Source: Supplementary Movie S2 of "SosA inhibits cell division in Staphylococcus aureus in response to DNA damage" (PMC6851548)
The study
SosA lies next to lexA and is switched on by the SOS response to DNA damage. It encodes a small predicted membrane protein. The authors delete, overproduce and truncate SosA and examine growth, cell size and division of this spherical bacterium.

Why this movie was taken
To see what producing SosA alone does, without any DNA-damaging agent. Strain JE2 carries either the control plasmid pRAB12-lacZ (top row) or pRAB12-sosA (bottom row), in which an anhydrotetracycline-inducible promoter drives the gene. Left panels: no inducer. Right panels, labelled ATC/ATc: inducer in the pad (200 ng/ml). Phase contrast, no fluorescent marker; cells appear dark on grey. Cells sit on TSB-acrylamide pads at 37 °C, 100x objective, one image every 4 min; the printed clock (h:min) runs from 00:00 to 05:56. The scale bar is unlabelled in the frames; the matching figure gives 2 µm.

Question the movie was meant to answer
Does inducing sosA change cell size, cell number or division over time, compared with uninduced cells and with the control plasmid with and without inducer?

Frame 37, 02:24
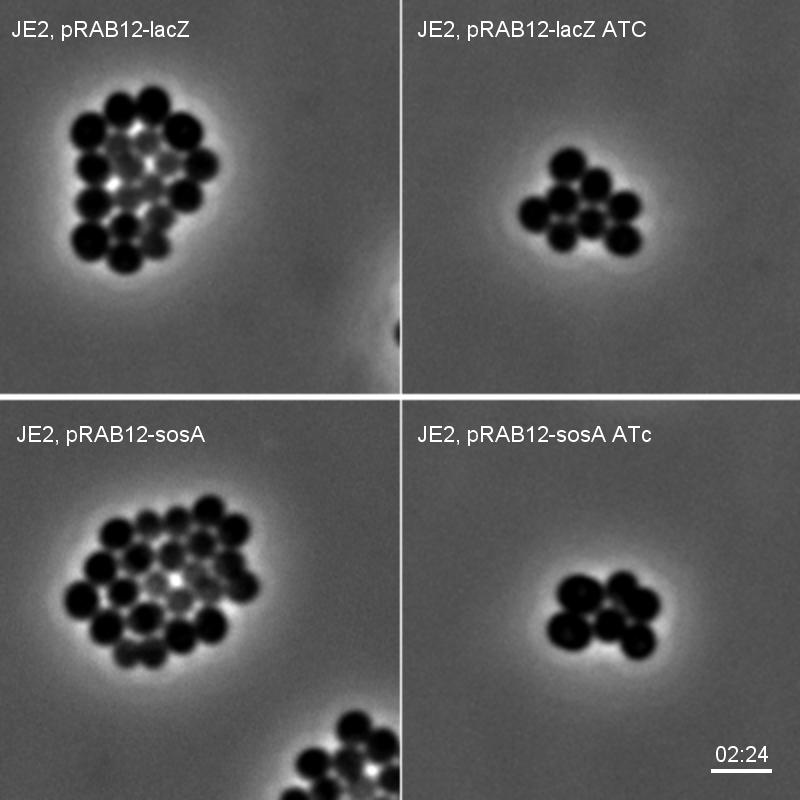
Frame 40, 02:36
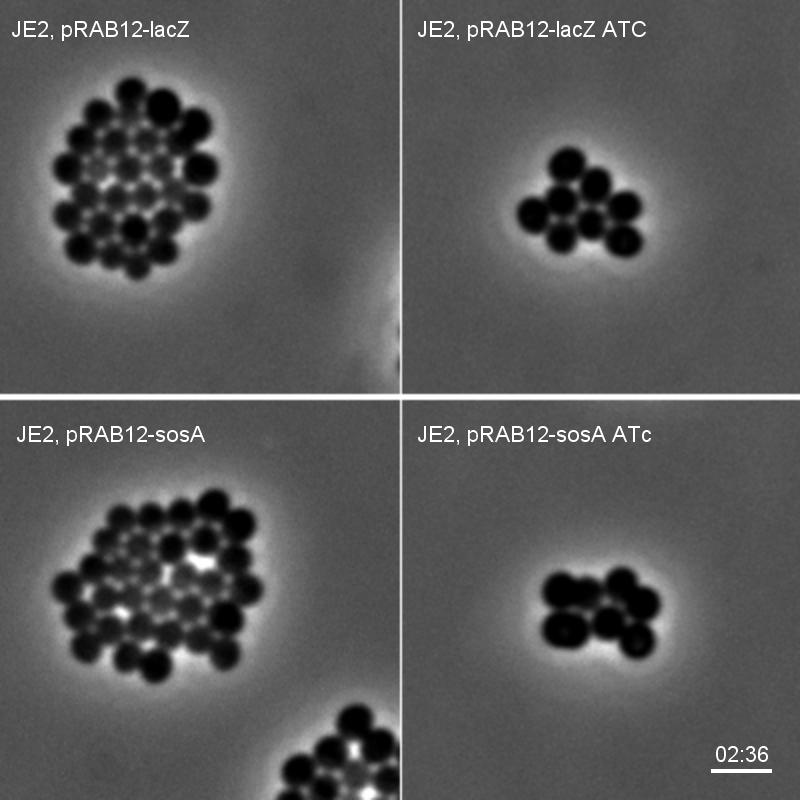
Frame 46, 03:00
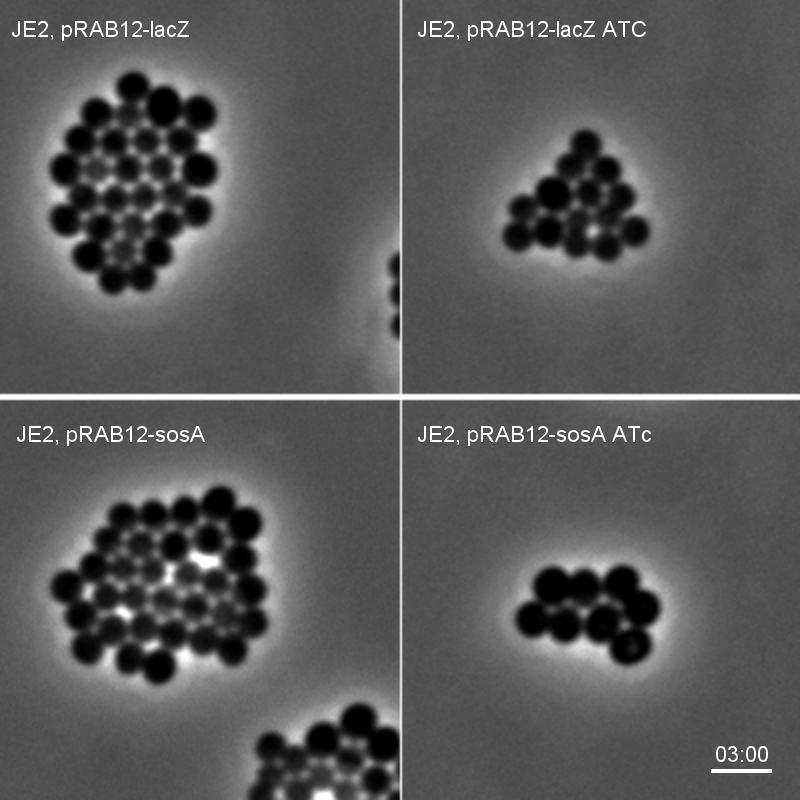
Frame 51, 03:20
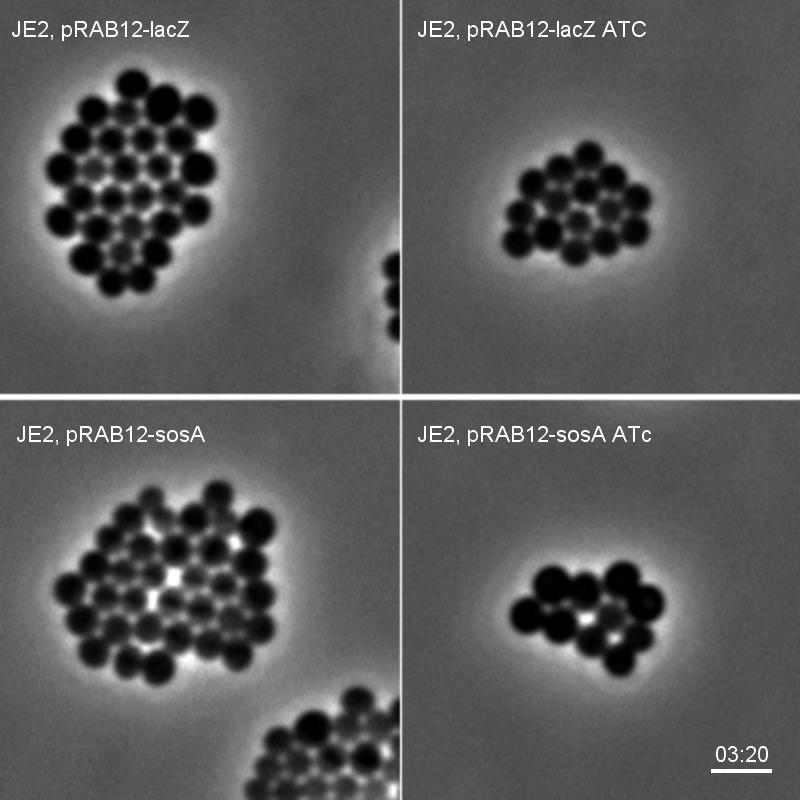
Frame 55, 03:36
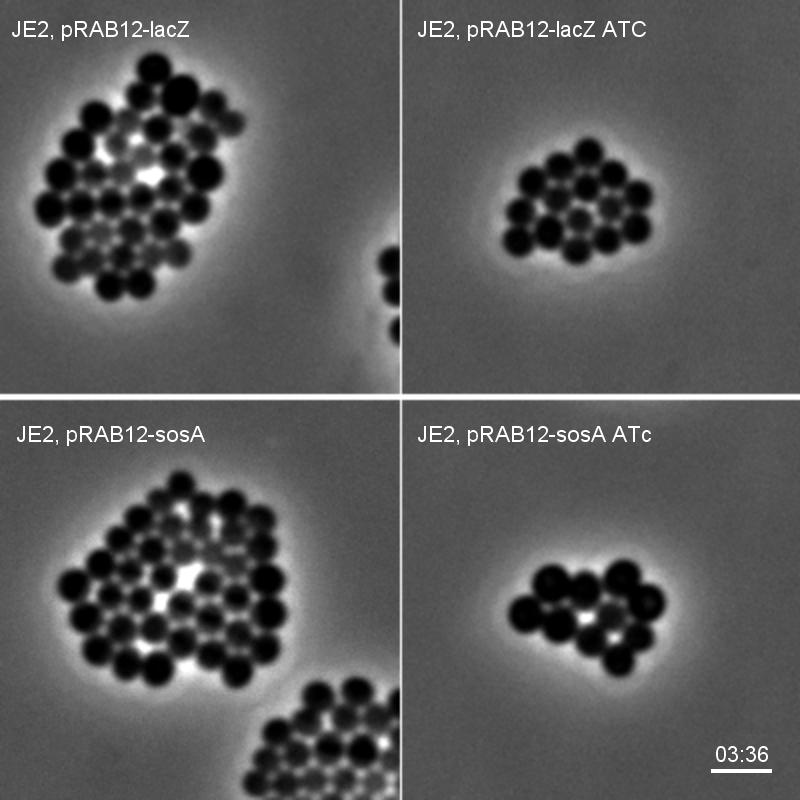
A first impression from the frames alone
The apparent pause at 02:40-03:20 may hide growth in height. Seen: daughters born at about 02:20-02:36 are pale and small, then interior cells darken by about 03:12 while the colony outline and count barely change; the next division burst starts near 03:28. Established: phase darkness depends on optical path, so on thickness and dry mass. Inference: cells may have been gaining height or dry mass when projected area suggested a stall. That would weaken the notes' 'little growth' readings and any growth rate taken from area alone. A slow refocus is the main alternative.

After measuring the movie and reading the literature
Newborn bacteria darken while colony spread slows
In two Staphylococcus microcolonies most new inner cells (21 of 24) start pale after dividing and darken over about 40 minutes while widening only 1-4%, but the colonies really do grow more slowly at that time and extra height was not measured.

Height could not be tested here: there is one phase plane, clipped at black. What can be said is narrower.

After the divisions near 02:20-02:36, interior daughters in both uninduced colonies are pale, then darken. Without selecting cells, 21 of 24 tracked interior cells darkened (9 of 11 lacZ, 12 of 13 sosA). Their spacing to neighbours rose 1.0% and 4.0% in about 32 min, and the same kind of spacing measure recovers imposed widening of 3 and 5%. The outline nevertheless grew 11% in each colony.

Focus is not the main cause. Paling happens cell by cell at division: lacZ frame 37 has undivided interior cells at 0-4 and daughters at 36-47 in one image. A real focus slip raises edge and interior together, and a blur strong enough to mimic the pale interior would make the edge pale as well. Background is flat or moves the wrong way. A small focus part in lacZ remains possible.

Does this hide growth? Perhaps in part. Phase darkness follows thickness times refractive index (established), so regained optical path is the likeliest cause. Equal slow growth in all directions seen through a steep phase response, a density change, or daughters rounding up could each do it. Several results speak against strong hiding: sosA cells did widen; only 7 of 12 interior cells darkened in the comparable sosAd10 period and 4 of 10 in the sosA mutant; and where outline growth nearly stops, darkening mostly fades (11 of 29 and 6 of 14), although 10 of 14 still darkened in a third window.

The pause is real as a slowdown. Outline growth at near-constant count fell 2.2-2.4-fold from the previous interdivision period, and cell number took 80-108 min to double against 44-48 before. Area may exaggerate the stall, by an amount not measured.

The source passages, Figures 2, 3, 5, 8 and 9 and the supplement text do not treat this, and no growth rate from area was found in them; the paper's conclusions are unaffected. The nearest paper, PMC4557339, already shows that S. aureus volume rises through the cycle and halves at division, through diameter changes near the limit of light microscopy. What is left is a modest caution for packed cocci: projected area is an uncertain measure of growth within one cycle. A membrane-dye z-stack would test height.

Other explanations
(a) Ordinary growth in all directions, 1-4% wider and equally taller, seen through a steep, clipped phase response: fits sosA (4% wider) well, lacZ (1%) less well; 25-30%; not excludable without calibration. (b) Dry-mass density rise at constant shape: inseparable from height in one phase plane; 15%. (c) Daughters born flattened or tilted that round up or rotate without growth: 15%; untested. (d) Halo/shade-off from crowding: large colonies stay paler, so a likely amplifier; as main cause 10%, because darkening proceeds with nearly fixed geometry. (e) Refocus: as main cause 5%; minor contributor in lacZ 25%. (f) Cells stacked by division in z: 5%, gradual change argues against. (g) Illumination or rescaling: under 2%. Contributors overlap, so these do not sum to one.

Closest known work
Nearest: PMC4557339 (passages opened). Super-resolution shows S. aureus volume rising throughout the cycle (0.47 to 0.91 um3), no significant gain at splitting, and a 26% diameter change near the limit of ordinary light microscopy. Same: growth between divisions that light microscopy misses, volume halved at birth. Differs: no phase darkness, no packed colony over time. Left as new: only the phase-contrast pale-to-dark course of packed daughters, and the caution about area. PMC9050864 (passages opened): E. coli area and dry-mass rates differ within a cell; halo trouble in microcolonies; differs in organism and uses quantitative phase. PMC4208374 (passages opened): E. coli colonies under agarose invade vertically at a break in area growth; stacking, not cell height. PMC13170230 (one methods passage): S. aureus in narrow channels; different effect. PMC8221806 (abstract only): fission yeast density drops at birth.

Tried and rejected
Refocus as main cause (real defocus frames, synthetic blur). Illumination drift. S3 lacZ as a replicate (same footage). Edge cells as a clean reference (clipped). Integrated contrast as dry mass (clipping, halo). Age versus intensity at frame 46: rho -0.52, p 0.057 (n=14) and -0.56, p 0.013 (n=19), a check, supportive but weak. Earlier 19 of 19 count: selected cells, replaced by 21 of 24. Claim that darkening itself slowed versus the previous cohort: dropped, n=3 per colony and different colony size. Against the reading: 3 of 24 interior cells did not darken; 4 of 12 unchanged and 1 paler in S3; 6 of 10 unchanged in S1 f49-57, with 7 of 17 edge cells paler.

